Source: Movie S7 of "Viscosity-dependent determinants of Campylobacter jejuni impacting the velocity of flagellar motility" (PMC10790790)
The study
The authors film individual C. jejuni cells, a bacterium with a single flagellum at each pole, in liquid media of different viscosities. They track the cells to measure swimming velocity, and compare wild type with strains in which particular genes are deleted, mutated or overexpressed.

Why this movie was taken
It belongs to a test of the protein VidB. Wild-type strain 81-176 carries a plasmid expressing extra vidB from the strong flaA (major flagellin) promoter, in addition to the normal chromosomal copy. Cells were grown as standing cultures for 24 h at 37°C in Mueller-Hinton broth without thickener (low viscosity, 1 cP), diluted in the same medium, and placed on a slide under a cover slip. Imaging is single-panel dark-field with a 100x objective; there is no fluorescent marker, and bacteria appear bright on a dark background. The file has 364 frames; frame interval and scale are not given, and no clock or scale bar is visible in the supplied frames.

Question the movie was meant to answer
How do wild-type cells with extra VidB move, if at all, in low-viscosity broth?

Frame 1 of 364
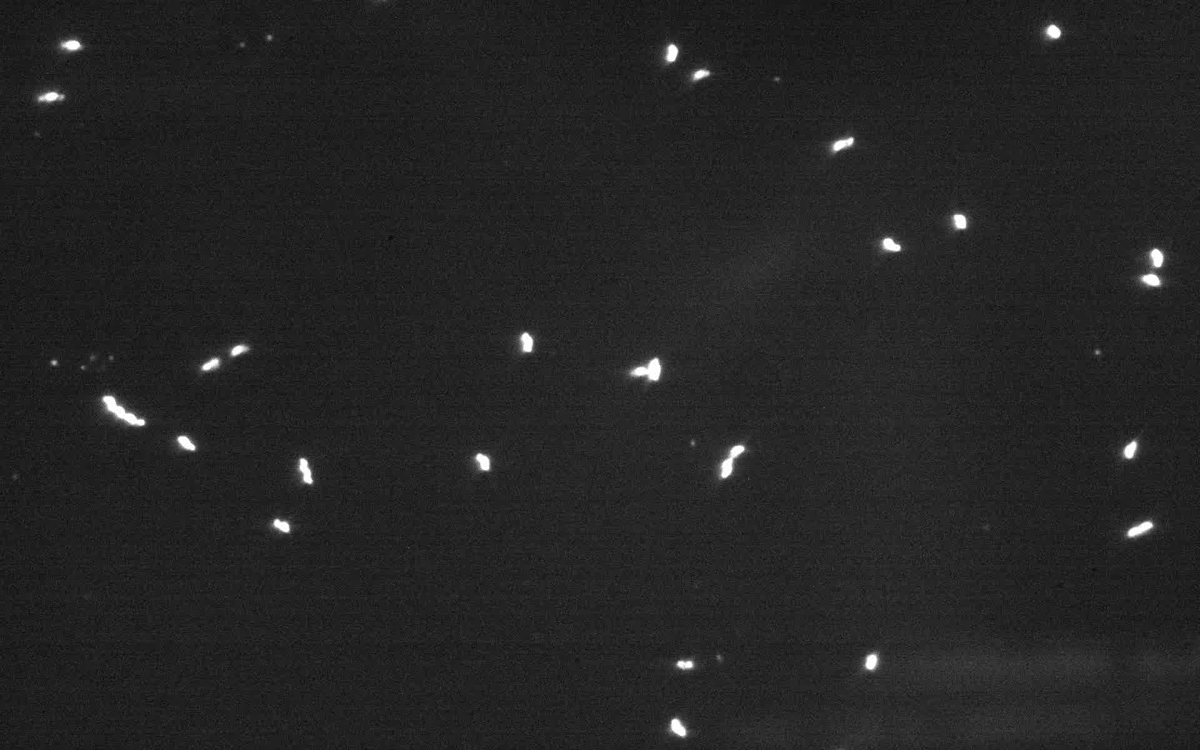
The cells are *Campylobacter jejuni*, helical rods that normally carry one flagellum at each pole. From other work, each flagellum is a helical filament turned by a membrane motor powered by ion flow through its stators. In viscous media the leading filament wraps around the body so that both flagella push the same way, but in thin broth only about half the cells swim wrapped and the rest keep both filaments pointing outward (PMC7332011). In the flagellar hierarchy, σ28 drives flaA late (PMC11187230), so this plasmid should add VidB as cells make major flagellin. VidB has been described as a brake or clutch that lowers motor output at low viscosity, with VidA counteracting it (PMC12445086), so excess VidB would be expected to hold cells back in this broth. One frame cannot show whether it does.

Roughly two dozen cells or small groups lie dispersed, mostly as single short rods. Several look bent or lobed, consistent with helical turns seen in projection. One longer form with three or four lobes is probably an elongated spiral cell or an unseparated chain, and the close pairs could be recent sisters or chance neighbours. The filaments are too thin to show here, so their presence cannot be judged. A still image also cannot separate swimming from drift or Brownian motion: directed runs would indicate working motors, whereas jiggling in place would suggest none, or cells stuck to the glass.

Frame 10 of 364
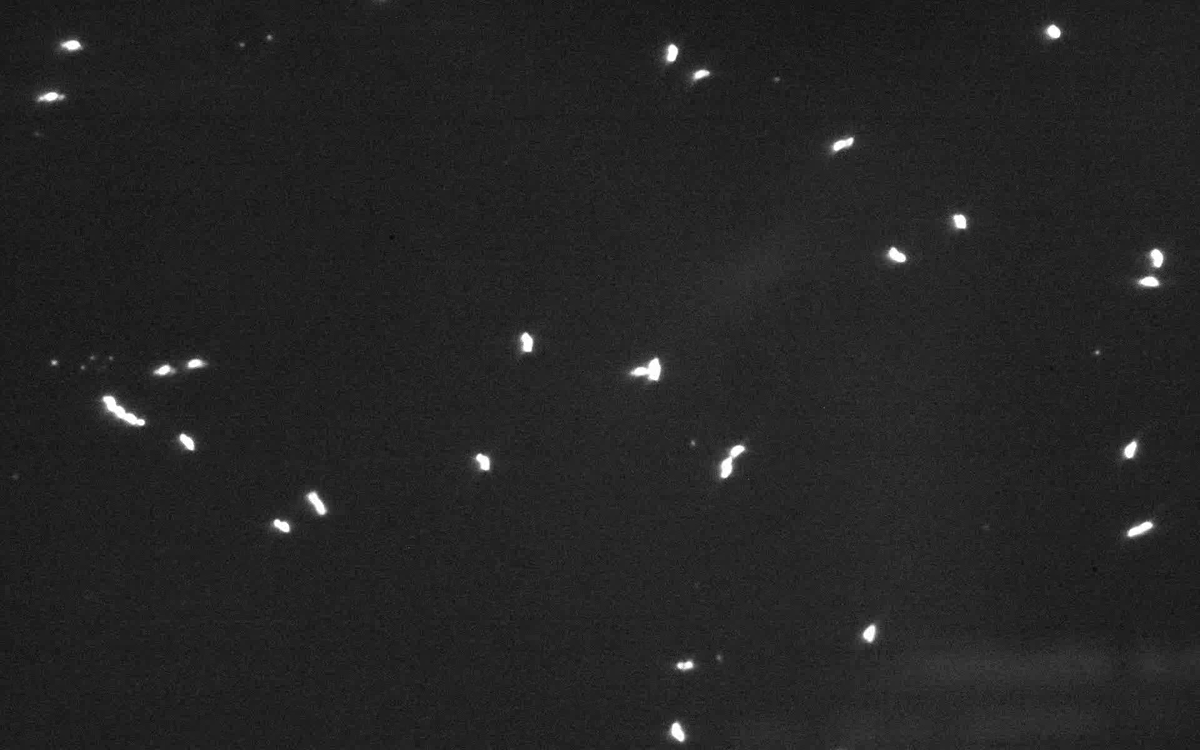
A minority of the cells are swimming, so extra VidB has not abolished motility in every cell in thin broth. A rod beside the left-hand group advances by more than its own length, mostly along its long axis. Its outline shifts between lobed and straight, which would fit a helical body rolling against flagellar rotation. Another cell near the lower edge moves steadily in nearly the opposite direction, and one at upper right shifts by about half a body length. The differing directions argue against bulk flow, and the sustained paths against Brownian drift, so working motors are the likely cause.

The close pair on the left travels sideways with its spacing nearly constant, so these are probably linked sisters or one long dividing cell rather than chance neighbours.

Most other cells hold both position and angle, barely jiggling, which suggests attachment to the glass. Their stillness therefore says little about their motors or VidB.

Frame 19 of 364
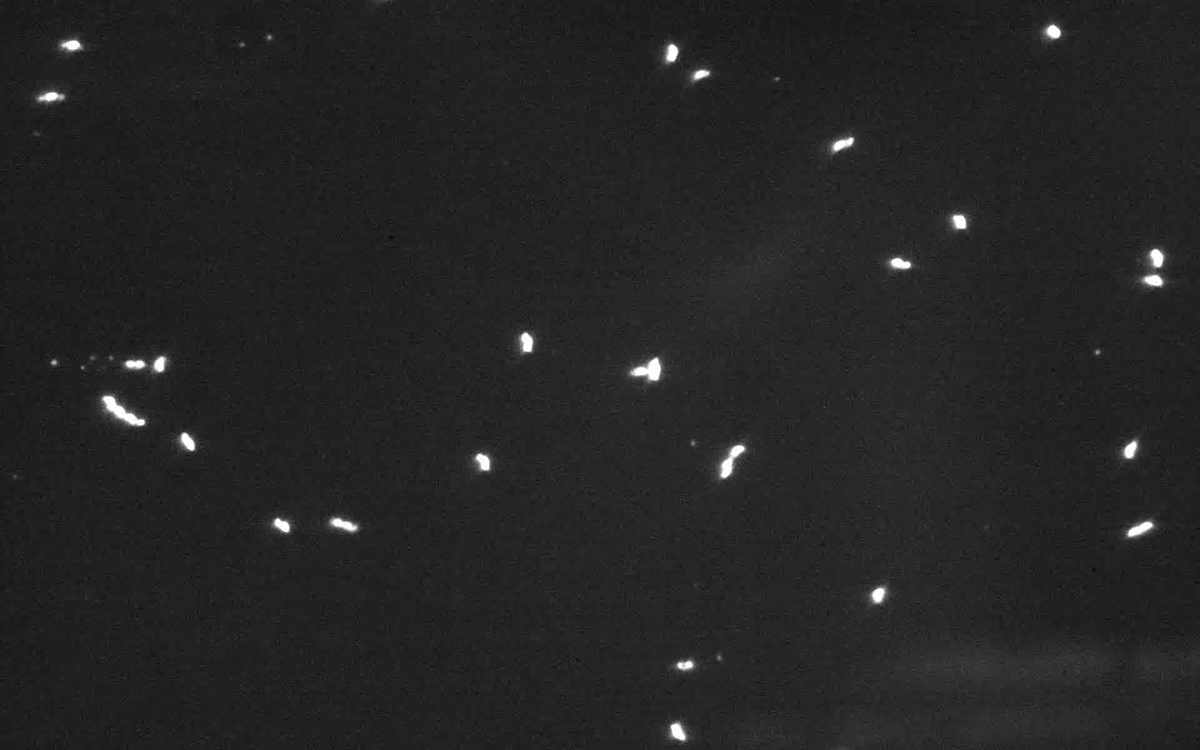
The motile cells differ in how long their runs last and how they steer, so the extra VidB leaves them able to swim in thin broth but not in one uniform pattern. The rod beside the left-hand group swims briskly at first, then slows and has almost stopped by the end, while its path and long axis swing together through roughly 40°. Such a smooth arc fits propulsion close to the glass, where counter-rotation of body and flagella makes many bacteria circle; an abrupt motor-driven reorientation fits less well. The slowing means its thrust was already fading or the glass was beginning to hold it. The lower cell runs about two body lengths on a nearly straight course.

The left-hand pair travels together at first, then its leading member halts while the trailing one closes in and pivots almost a right angle. This weakens my earlier reading of a rigidly linked pair: a flexible division joint is possible, as are two separate cells. The leader may have caught on the glass. The upper-right cell turns and nearly stops, while most others remain fixed.

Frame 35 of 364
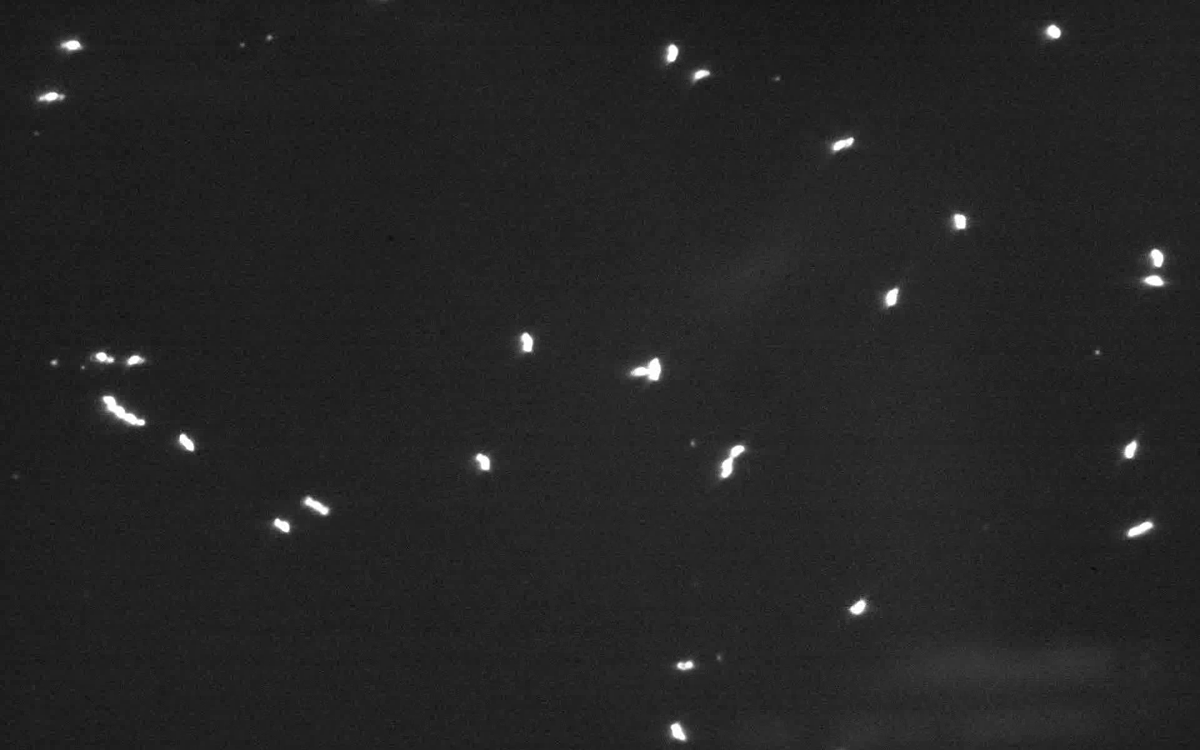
The swimming cells are now switching between running, pausing and reversing, so excess VidB has not locked them into one direction. The rod near the left-hand group edges forward, stalls for several frames, then backs away by about one body length along its long axis, so its former rear pole now leads, and it comes to rest again at the end. The lower cell advances briefly, then retraces and overshoots its path. These reversals are not simultaneous, which points to each cell's own motors rather than flow. In other work on viscous media, *C. jejuni* reverses when its motors switch rotation and the two flagella exchange wrapped and trailing roles (PMC7332011). The motors probably switch here too, but in thin broth many cells swim unwrapped, so the exchange of wrapping is only a guess. A brief snag on the glass could contribute to the stalls.

The upper-right cell swings nearly a right angle, makes a short run, pauses and restarts. The left-hand pair opens to its full spacing, folds shut again for a few frames, then reopens and moves off together. Opening and folding twice while staying together gives a flexible link more support than two cells meeting by chance. The stationary majority remains fixed.

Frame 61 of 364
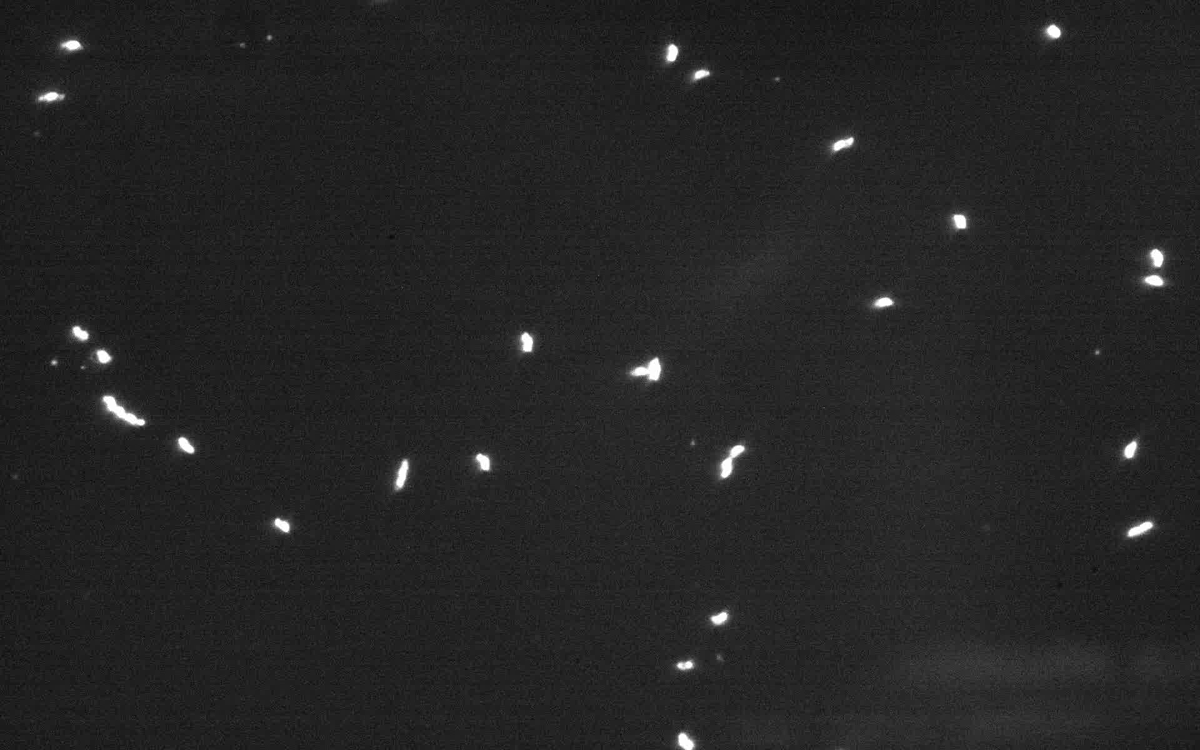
The swimming cells can sustain thrust as well as switch direction, so extra VidB has not confined them to brief runs. The lower cell makes the longest clear run yet, covering nearly seven body lengths with only gentle steering and no reversal. The rod near the left-hand group ends its backward run at the outset and sets off again with its original pole leading, a second reversal. It then follows a smooth arc, its body axis turning about 100° with its path, which strengthens the case for surface-guided circling. Near the end it stops for about one frame and has begun to back along its axis in the last one. No visible neighbour touches it, so a third motor switch is the likeliest cause.

The upper-right cell pivots strongly but barely advances, perhaps because it is lightly stuck or its two flagella push out of balance. The left-hand pair folds, swings around, then reopens and speeds away with its spacing restored, further supporting a flexible link between unseparated sisters. Most other cells remain fixed, though one at the lower edge shifts and pivots in small jumps. Without a control, none of this shows whether VidB changes speed or the motile fraction.

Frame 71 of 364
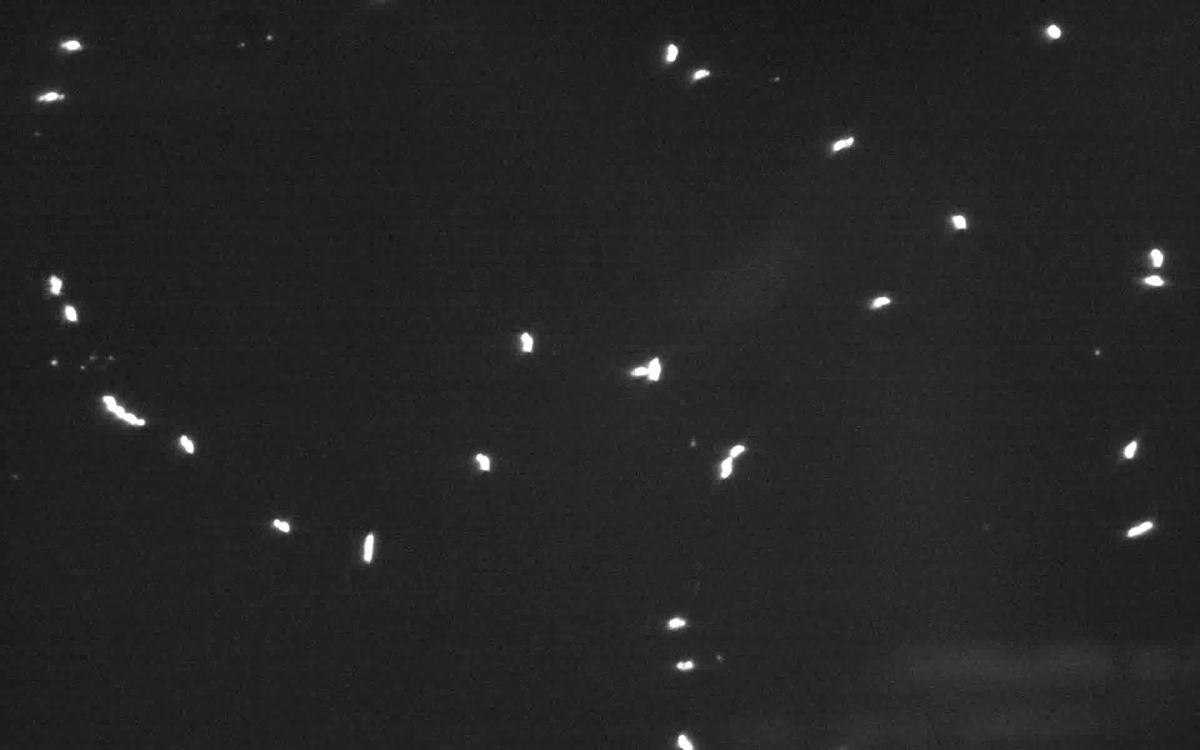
The long rod has reversed again: it runs back out of its arc with its former rear pole leading, so cells with extra VidB can switch their motors and at once build strong thrust the other way. It covers about two and a half body lengths without turning end over end, and it moves about half as fast again as on its previous run. Unequal thrust from the two poles, or less drag from the glass on this course, could explain that difference. Its path is almost straight while its axis tilts and swings back, probably wobble of a helical body turning against its flagella, or steering by the nearby glass.

The lower cell holds its run without reversing and covers two body lengths or so more slowly, roughly at right angles to the rod, past a neighbour that does not move. That neighbour and the tiny still particles behind the pair again argue against flow.

The left-hand pair travels along its own line, which turns by about 15° while its spacing barely changes. This strengthens the case for linked sisters, possibly driven by flagella at their outer, older poles, though these are unseen. The upper-right cell has almost stopped, and the others remain fixed.

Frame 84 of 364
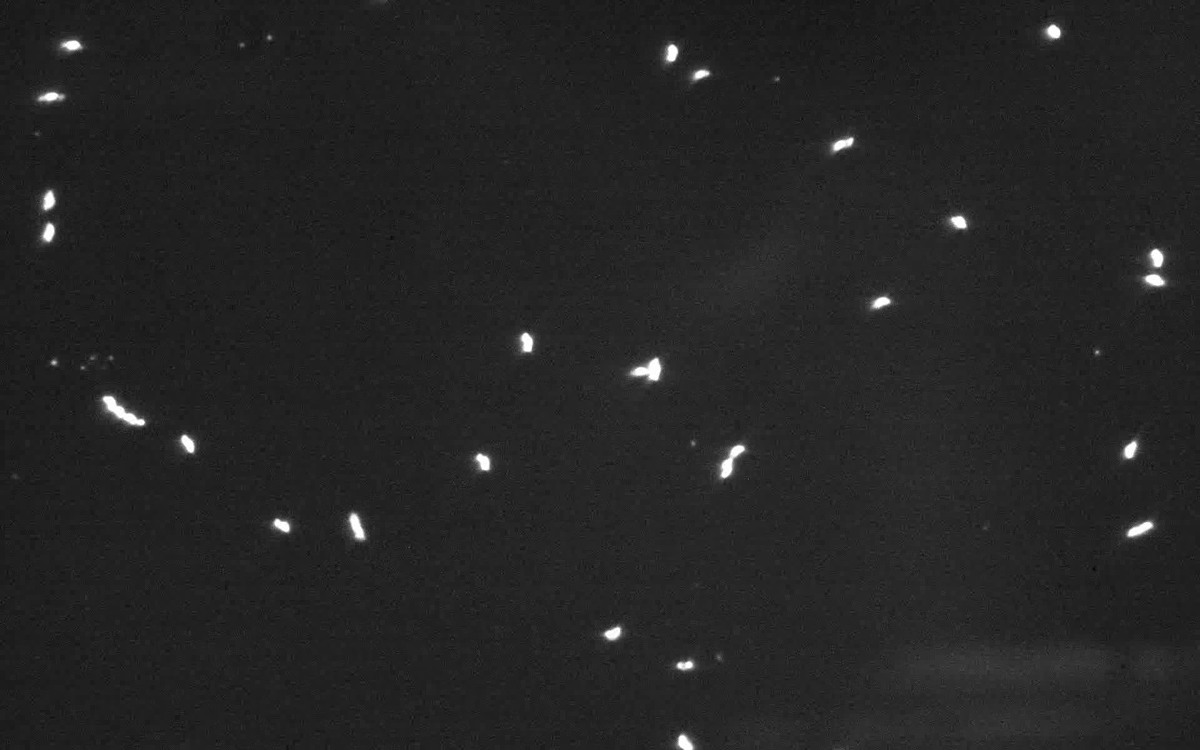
The swimming cells are switching direction independently: one reverses while the others hold their runs, so extra VidB has not removed this control. The long rod swims a little over a body length, then backs up about two body lengths with its former rear pole leading. Its axis barely changes at the turnaround, so this is a true reversal rather than a U-turn. The switch takes only a few frames, without the near-stall seen before its first reversal, and no visible neighbour is touching it. A coordinated motor switch is therefore likelier than a snag. It returns about a fifth more slowly than it went out, so either pole can lead but the two directions do not give quite the same speed, and its return path curves gently.

The lower cell goes straight on for about three body lengths. The pair travels steadily while its line swings roughly 30° at nearly constant spacing, again supporting a link between sisters. The upper-right cell and the stationary majority stay in place.

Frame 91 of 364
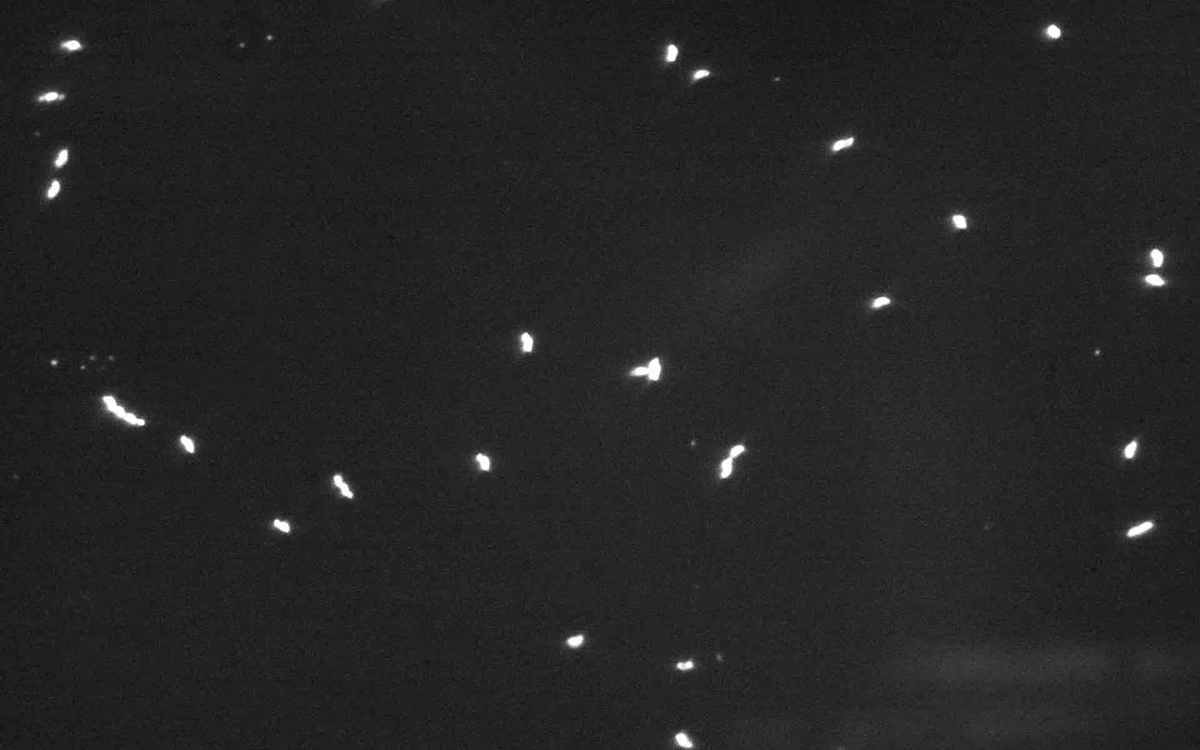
The three motile groups all keep thrust on through this interval with no stall or reversal, so the long rod's switch was followed by a sustained run with its new leading pole. The long rod, the lower cell and the pair cover nearly equal distances at an even pace, about one and a half body lengths for the long rod and two for the lower cell. The pair, with two bodies to drag, is no slower than the single cells, so probably both sisters contribute thrust.

The pair's line tilts about 15° with its path while its spacing holds, and its members tilt slightly out of step, as a flexible link would allow. The long rod bends the opposite way, and its axis swings about 20°, more than its path, as its outline turns from straight to lobed. That looks more like helical-body wobble than pure circling near the glass. Opposite turns also show that one shared surface-guided sense cannot explain all the steering. The other cells stay essentially in place.

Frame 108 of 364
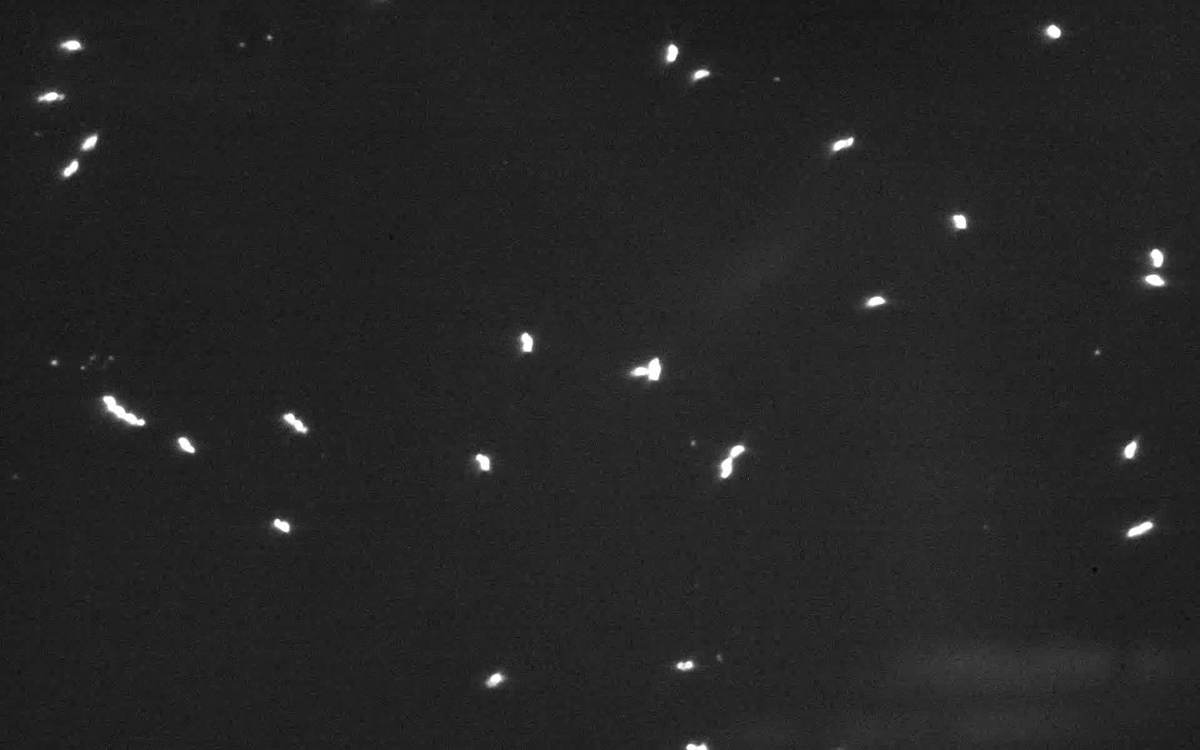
The left-hand pair stalls and folds up before swimming off again, while the two single swimmers keep running without a reversal. The pair's trailing lower member pivots crosswise and the upper, leading one backs toward it, closing their spacing to about three-fifths. The lower member then swings back into line, and they move away together along a line turned by about 20°, with their original spacing restored. As in the earlier folds, this argues against a rigid link and fits sisters on a flexible joint. Probably their motors briefly pushed against each other until one switched, though a snag on the glass or two independent cells remain possible.

The long rod swims about two and a half body lengths on a nearly straight course, slowing slightly late on, while its axis swings steep and back twice. That repetition favours helical-body wobble over steering. The lower cell covers about four body lengths.

At the lower edge, the cell that moves only in small jumps abruptly shifts and tilts, then stops. At least some apparently fixed cells may therefore be only loosely held. The others barely change.

